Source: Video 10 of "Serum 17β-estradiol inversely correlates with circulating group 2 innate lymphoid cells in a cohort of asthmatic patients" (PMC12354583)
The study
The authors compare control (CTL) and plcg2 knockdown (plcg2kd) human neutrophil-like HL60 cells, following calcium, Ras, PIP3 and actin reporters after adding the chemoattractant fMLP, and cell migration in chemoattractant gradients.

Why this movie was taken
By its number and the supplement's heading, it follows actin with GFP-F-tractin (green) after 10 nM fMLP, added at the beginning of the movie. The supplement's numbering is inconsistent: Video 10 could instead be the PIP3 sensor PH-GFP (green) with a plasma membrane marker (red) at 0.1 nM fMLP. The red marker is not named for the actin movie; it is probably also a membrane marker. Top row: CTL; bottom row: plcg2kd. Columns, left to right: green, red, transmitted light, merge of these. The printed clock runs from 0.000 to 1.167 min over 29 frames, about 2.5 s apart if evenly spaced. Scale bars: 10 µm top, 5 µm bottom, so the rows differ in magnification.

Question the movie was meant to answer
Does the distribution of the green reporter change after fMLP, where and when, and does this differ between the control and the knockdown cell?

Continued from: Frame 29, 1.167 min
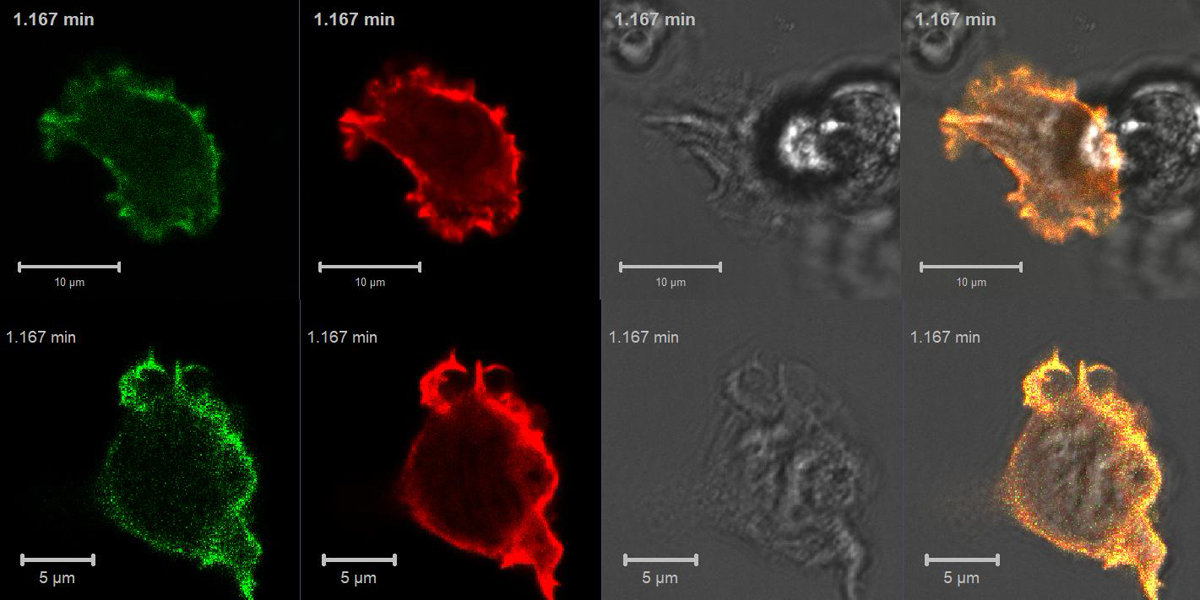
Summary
In neutrophils, fMLP receptors signal through Gβγ, Ras and PI3K to Rac and Arp2/3, which build branched actin under the membrane. PLCγ2 acts alongside, releasing calcium, which helps recruit the Ras inhibitor CAPRI in HL60 cells [PMC9630474]. The reporter is most likely F-tractin, so its redistribution probably reports F-actin. Both HL60 cells began polarized: the control cell had folded protrusions on one side, and the knockdown cell had two ruffled lobes. A rim surrounded the knockdown cell by about 0.125 min and the control by 0.167 min, matching disturbances one frame apart that probably mark fMLP addition. The control rim was brightest near 0.625 min, dipped at 0.750-0.833 min and partly recovered; most old protrusions were gone by 0.542 min, apart from a tail. Spikes arose on new cortex from 0.625 min, and by 1.000-1.167 min ruffled lamellae lay on several sides. The knockdown rim was brightest near 0.250 min and faded gradually along its rear, clearly by 0.625-0.708 min, while its original side kept ruffling and its corner formed open, cup-like arches after 0.958 min. Neither cell had settled on a new single front by 1.167 min.

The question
Partly. The reporter does redistribute after fMLP in both cells, from one side to most of the perimeter (0.000 versus 0.208 min), rising more than twofold on formerly faint cortex. The probable membrane marker rises there almost equally, so the rim may reflect folded membrane, focus or signal leak between channels as much as new actin. Later, the control cell concentrates reporter in spikes and lamella edges on several sides (0.708, 1.000 and 1.167 min), and the knockdown cell along its original ruffled side and corner. In the control fan and knockdown arches (1.000-1.125 min), reporter exceeds that of equally marker-bright body regions by roughly 15% and 25%, the best evidence for local actin enrichment. The early rim does not visibly require full PLCγ2, while the later patterns differ. The movie cannot attribute that difference to PLCγ2: each condition has one cell, starting shapes and magnifications differ, focus shifts, and there is no unstimulated comparison.

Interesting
1. The control cell loses its initial protrusive side, whereas the knockdown cell keeps its own and was flat and ruffled from the start. Less calcium could mean less CAPRI at the membrane and more persistent Ras; HL60 cells lacking CAPRI are flatter, with very active protrusions [PMC9630474]. This is a weak guess from one cell. Test: stimulate many shape-matched cells, image Ras and CAPRI with front position, and re-express PLCγ2.

2. The control cell's outline in this plane grows from about 130 to 210 µm² between 0.917 and 1.167 min. Much of the first jump is a sheet settling into focus, but its edge then advances about 0.1 µm per second. Spreading neutrophils are known to draw on surface wrinkles [PMC5575107], which could supply membrane here. Test: image volumes rapidly in isolated cells, with a wrinkle or tension probe and Arp2/3 inhibition.

3. The knockdown cell's paired arches resemble macropinocytic cups, suggesting that cup-forming ruffling persists with reduced PLCγ2. I am moderately sure they are open folds, but saw no sealing. Test: add fluorescent dextran, image volumes, count sealed vesicles in both genotypes, and inhibit PI3K.

